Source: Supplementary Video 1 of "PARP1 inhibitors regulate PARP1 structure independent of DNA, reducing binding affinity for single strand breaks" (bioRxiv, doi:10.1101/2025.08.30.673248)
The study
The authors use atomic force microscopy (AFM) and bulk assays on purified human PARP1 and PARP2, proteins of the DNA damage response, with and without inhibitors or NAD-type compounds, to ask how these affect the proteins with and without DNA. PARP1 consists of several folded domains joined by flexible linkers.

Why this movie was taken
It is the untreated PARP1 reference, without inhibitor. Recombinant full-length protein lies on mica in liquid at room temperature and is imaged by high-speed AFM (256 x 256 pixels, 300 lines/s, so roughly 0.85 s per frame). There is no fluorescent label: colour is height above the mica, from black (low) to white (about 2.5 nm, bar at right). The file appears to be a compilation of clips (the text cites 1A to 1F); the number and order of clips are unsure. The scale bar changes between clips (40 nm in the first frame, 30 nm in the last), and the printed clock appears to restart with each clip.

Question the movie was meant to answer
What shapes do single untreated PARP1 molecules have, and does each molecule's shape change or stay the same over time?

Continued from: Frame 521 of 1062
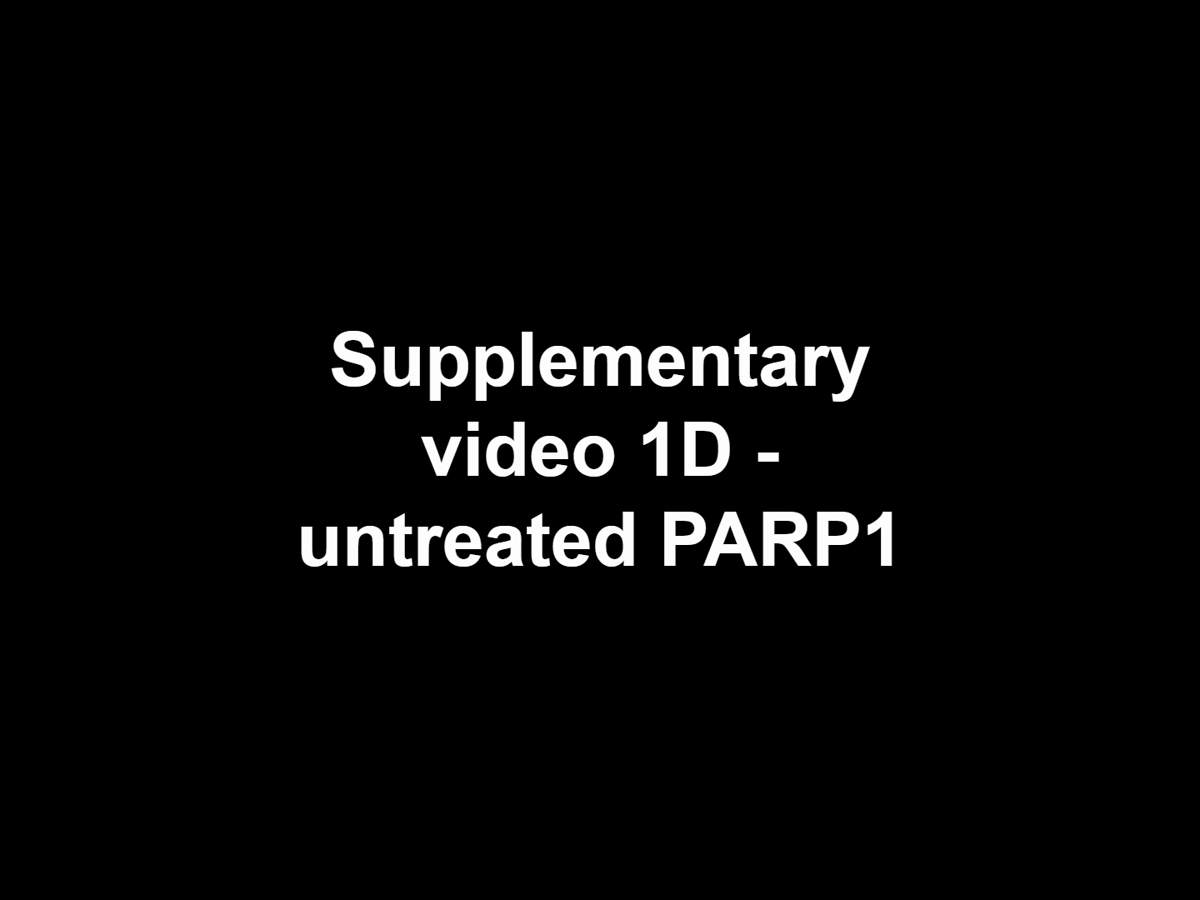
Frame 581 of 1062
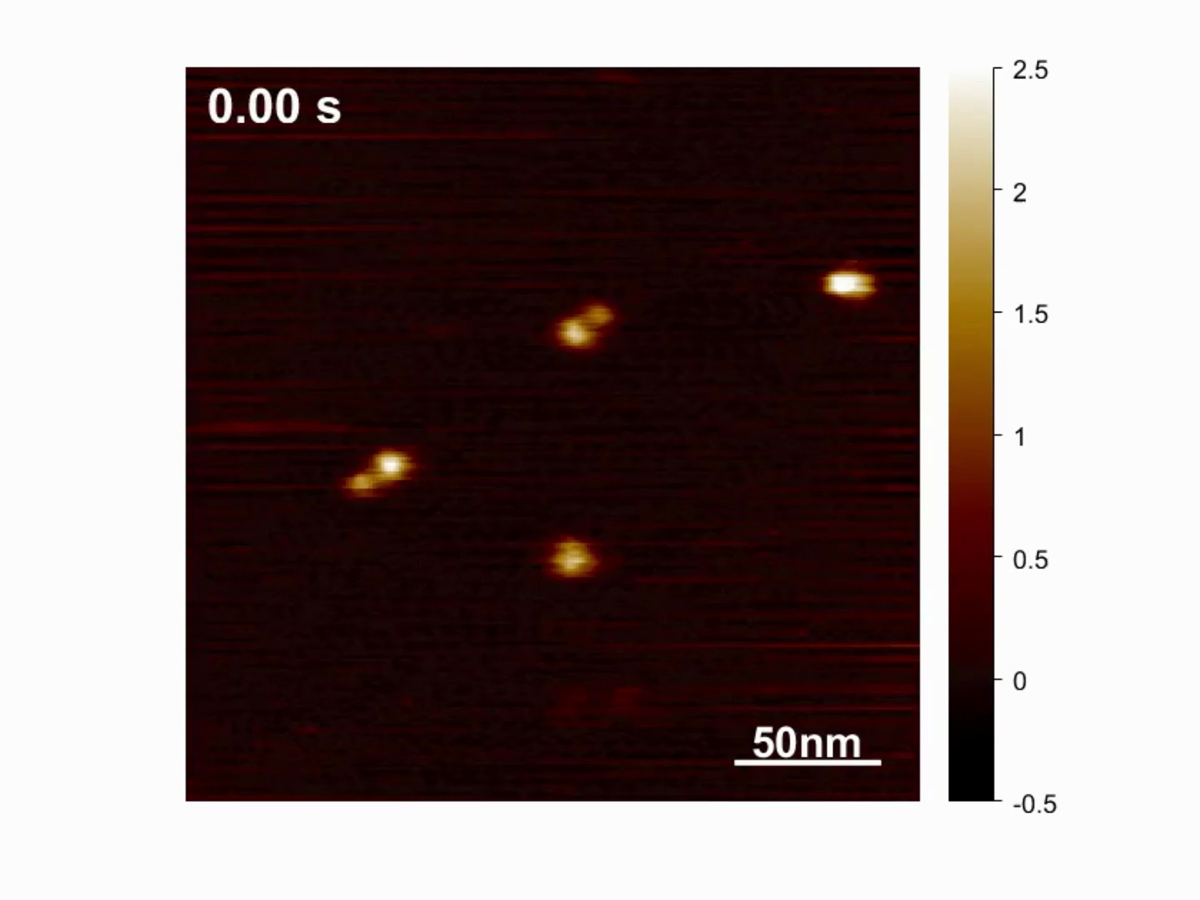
Four PARP1-sized particles start this new recording in different arrangements, probably a fresh set of molecules, so the variety recurs within one field under shared conditions. Two have paired lobes, one taller (above 2 nm) and one lower (about 1.5–2 nm), about 10 and 11 nm apart and fused or joined by a low bridge. This repeated asymmetry probably reflects unequal domain clusters within one protein, although two touching particles cannot be excluded. A double tip is unlikely, because the taller and lower lobes are in opposite order in the two molecules.

The third is one compact, slightly lumpy body about 15 nm across, as if its domains were gathered together. The fourth is taller, near or above 2.5 nm, and elongated along the scan direction, so stacked domains or tip-driven motion could shape it. Two faint patches, about 0.5 nm high, are too low for typical folded lobes. None is as extended as the most open earlier molecules, but this is only the starting state.

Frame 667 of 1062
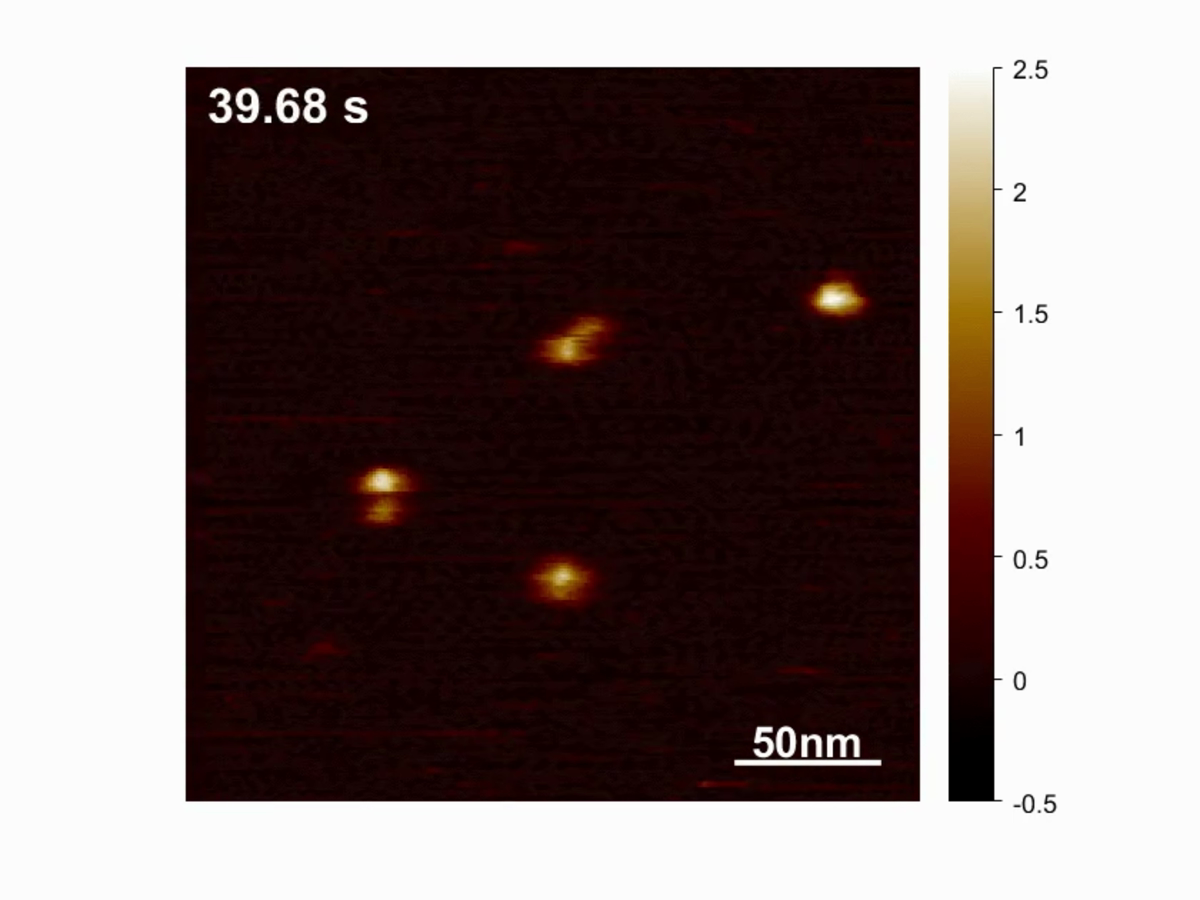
One of the two-lobed PARP1 particles rearranges while its neighbours largely keep their shapes, so domain mobility again differs between molecules under the same scan. Its lobes draw from about 11 nm into one elongated body for much of the first 20 s, keeping their direction throughout. Between 20.5 and 21.8 s, within one scan, the lower lobe pivots roughly 40° around the taller one, and it drifts a further 20° or so by the end. They nearly fuse again at 33 s, then part to about 10 nm with a clear cleft at 39.7 s. Staying partnered through this pivot favours one molecule hinging on a flexible linker over two touching particles. The sudden step followed by many scans in the new direction suggests a switch between two preferred placements, perhaps between mica contacts. Thermal motion is the probable driver, with tip pushing possible.

The other two-lobed molecule keeps its asymmetry and bridge with no lasting loosening, while the compact one stays a single body for 40 s without opening. Its domains may be held by mutual contacts or by mica. The tallest particle alternates between elongated and rounder outlines, but saturated height hides its internal arrangement. The faint patches merge into one by 1.3 s, and that has left its place by 15 s, consistent with loosely bound material.

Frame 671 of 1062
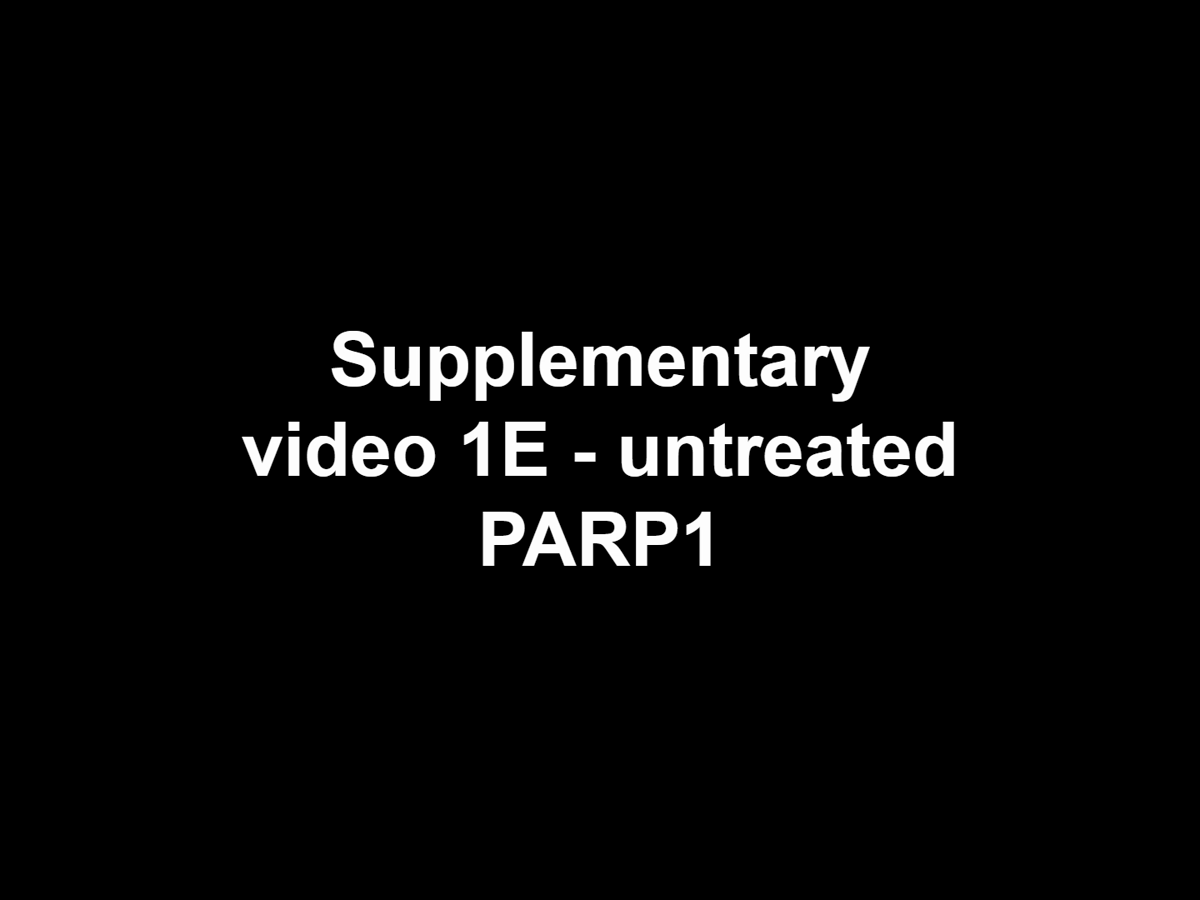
PARP1 shows no new behaviour here: clip 1D ends and a title card introduces 1E, another recording of the untreated protein. When last seen at 39.68 s, all four particles were still on the mica. The pivoting molecule had its lobes about 10–11 nm apart across a cleft, the other two-lobed one kept its bridge, and the remaining two were single bodies.

Clip 1D adds pivoting with little net change in spacing, so the link between domain clusters appears to allow a change of angle as well as of length. It also shows that mobility is uneven: the compact molecule never opened in about 40 s. Compact and open forms may still be states of one protein that exchange slowly, or mica may hold some molecules closed; this clip cannot separate these. A compact molecule opening in 1E, probably on fresh molecules, would favour exchange.

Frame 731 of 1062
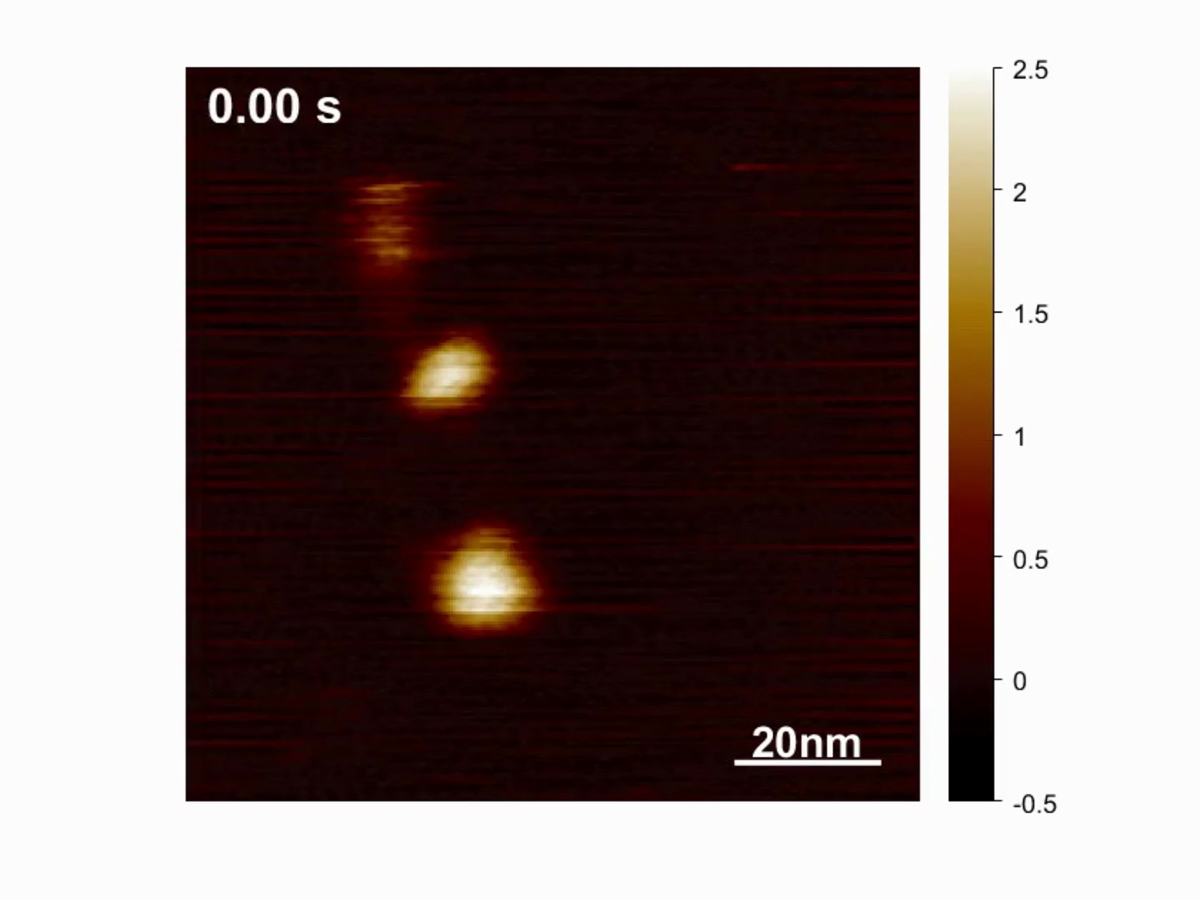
PARP1 starts clip 1E, probably with fresh molecules, in what look like one very open and one compact arrangement. The open candidate pairs a smooth, oval lobe over 2 nm high with a ragged, lower one about 22 nm away, near the widest spacing seen so far. A trace only a few tenths of a nanometre high runs part of the way between them, across the scan lines, so it could be a stretched linker, but two separate particles remain possible.

The ragged lobe is broken up line by line while its partner in the same scan is smooth. It is therefore probably moving during the 0.1–0.2 s the tip takes to cross it, as a weakly anchored domain cluster on a tether might, though the tip may be pushing it.

The other particle, about 29 nm from the oval lobe with no visible link, is a single body about 14 nm across, near 2.5 nm high, with a lower, slightly streaky shoulder. That shoulder may be a less tightly packed domain, and is where opening could show first.

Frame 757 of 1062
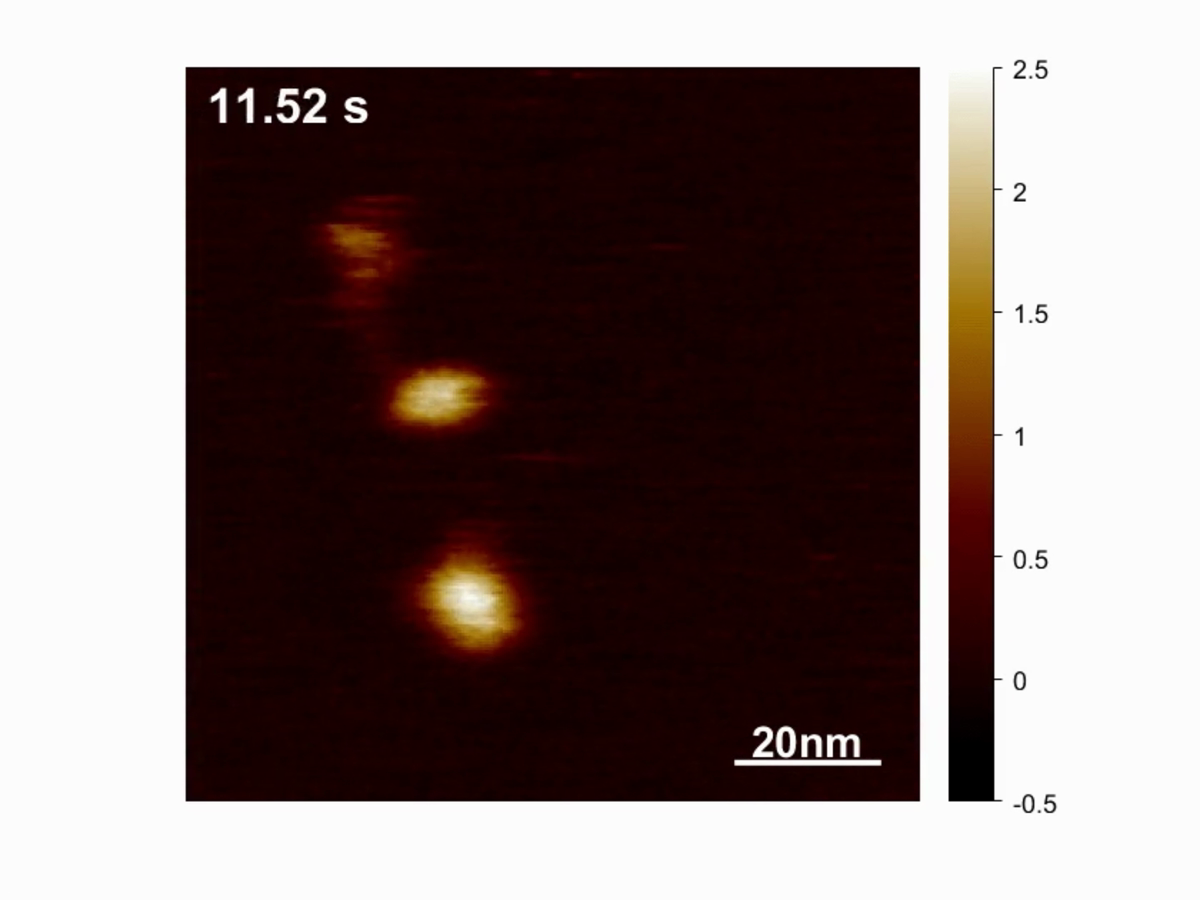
The open PARP1 draws in and stretches out again, behaving like two domain clusters on one flexible tether. Its lobes close from about 22 nm to 17 nm by 3.8 s, hover around 17–19 nm until 9 s, then part to about 23 nm by 11.5 s. As they part, the thin trace reappears and now runs obliquely almost to the end of the oval lobe. This strengthens the case for one molecule with a stretched linker over two separate particles.

The smaller lobe is rounder while close and ragged again when extended, so its domains probably have more freedom or weaker mica contact at full reach; tip dragging could produce both effects. The oval lobe stays smooth but turns in the last step, perhaps pulled by the linker or simply rotating.

The compact PARP1 loses its raised shoulder by 3.8 s, leaving only a faint, streaky fringe there. That domain may have tucked into the main body or become too mobile to image. No second lobe has separated, so this is rearrangement rather than clear opening.

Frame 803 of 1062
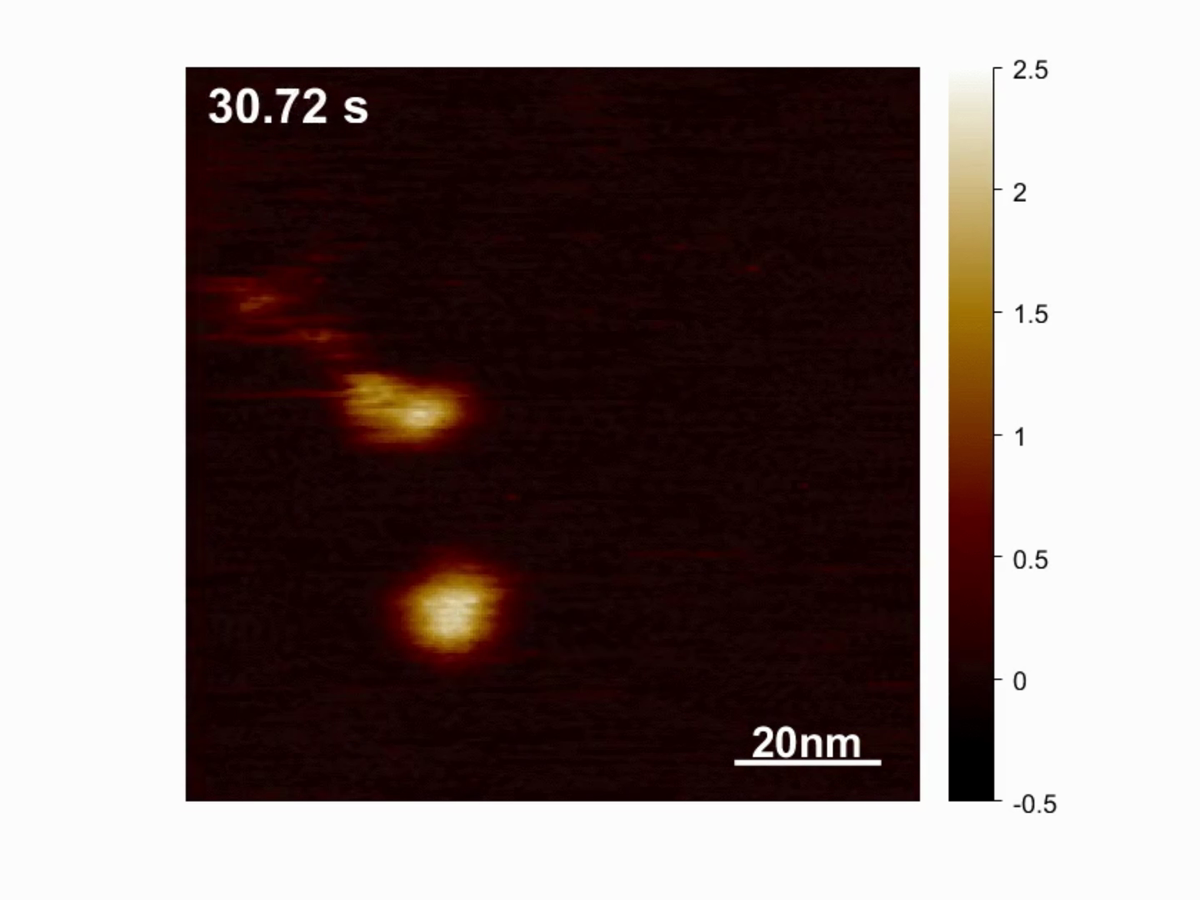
The open PARP1's mobile domain cluster now swings back and forth on its tether and appears in more than one piece, so the molecule samples angles as well as lengths. It closes from about 23 to 18 nm by 14 s, then swings out to one side by 17.9 s, returns at 20.5 s as a ragged chain joined to the oval lobe, and swings out again by 23 s, nearly 70° from where it stood at 14 s. It is back about 40° by 25.6 s at roughly 17 nm, then stretches out again to about 27 nm. Two excursions and returns in about 12 s, ending at different angles and lengths, fit a loosely tethered cluster better than a one-way rearrangement.

At 17.9 and 24.3 s, separate low features lie nearer to and farther from the oval lobe. They could be different domains moving apart, or one cluster caught twice by jumping about 0.1 s between scan lines. By 30.7 s a ragged part about 2 nm high is fused to the formerly smooth oval lobe, while faint streaks remain farther out. A mobile domain may have docked there, or the oval lobe may be loosening; tip pushing could contribute.

The compact PARP1 briefly shows a low shoulder again at 17.9 s, then becomes rounder. That domain probably loosens and tucks back reversibly, but the molecule still does not open.

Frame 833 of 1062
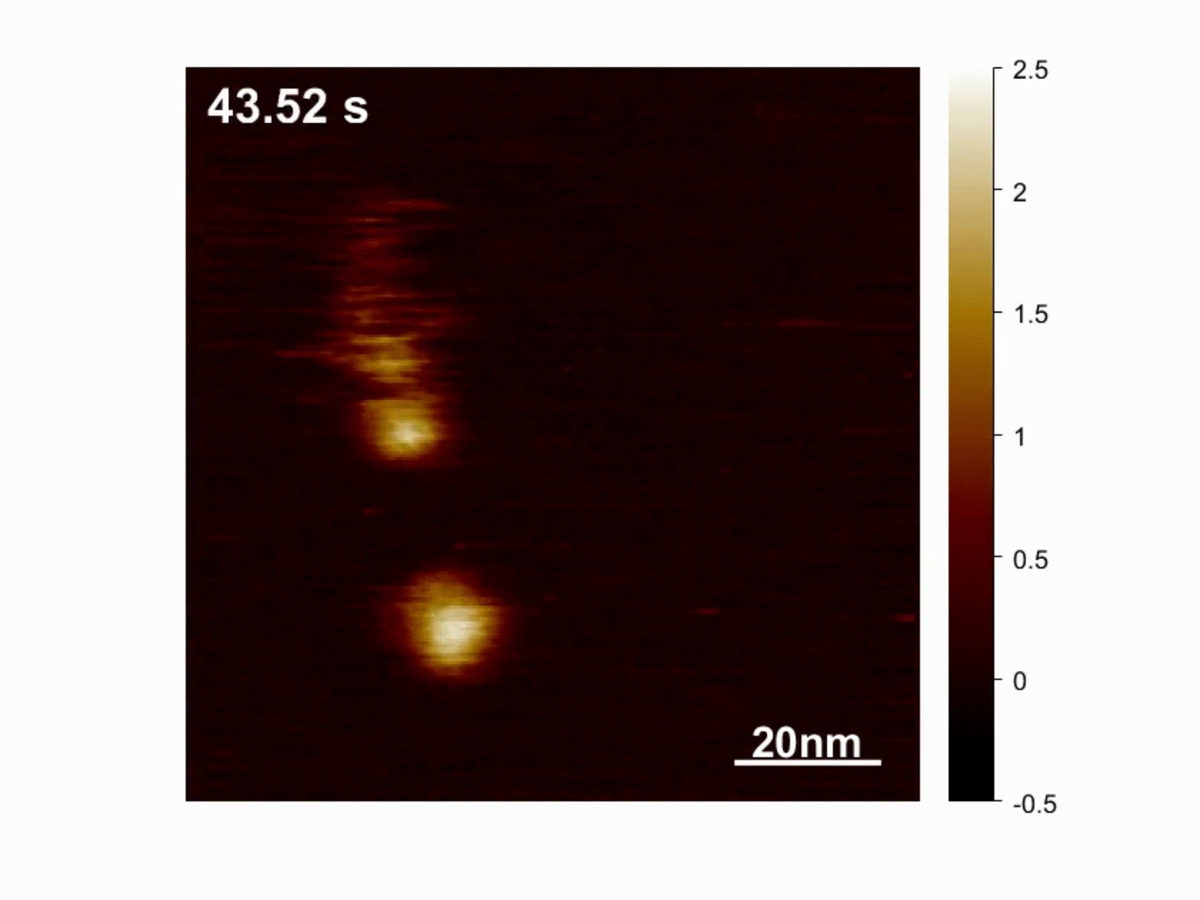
The open PARP1 gathers in almost completely and then bursts open again, now looking like a chain of at least three parts rather than two clusters on one tether. From 33 to 37 s it is mainly one body about 2 nm high or more, with only faint streaks about 15 nm away. By 39.7 s those have shrunk to a fringe on a lower, longer body, so the outer domains have probably drawn in. The body kinks into two joined pieces at 42.2 s, and 1.3 s later it is a small smooth lobe, a ragged part about 10 nm away and a streaky tail reaching about 30 nm.

The smooth lobe ends smaller than the body at 33 s, so some domains had probably docked there and come loose again. The streaks suggest motion between scan lines, making 30 nm the reach swept rather than a fixed length; tip pushing may contribute.

The compact PARP1 turns slightly and shows only a low fringe, still without opening.

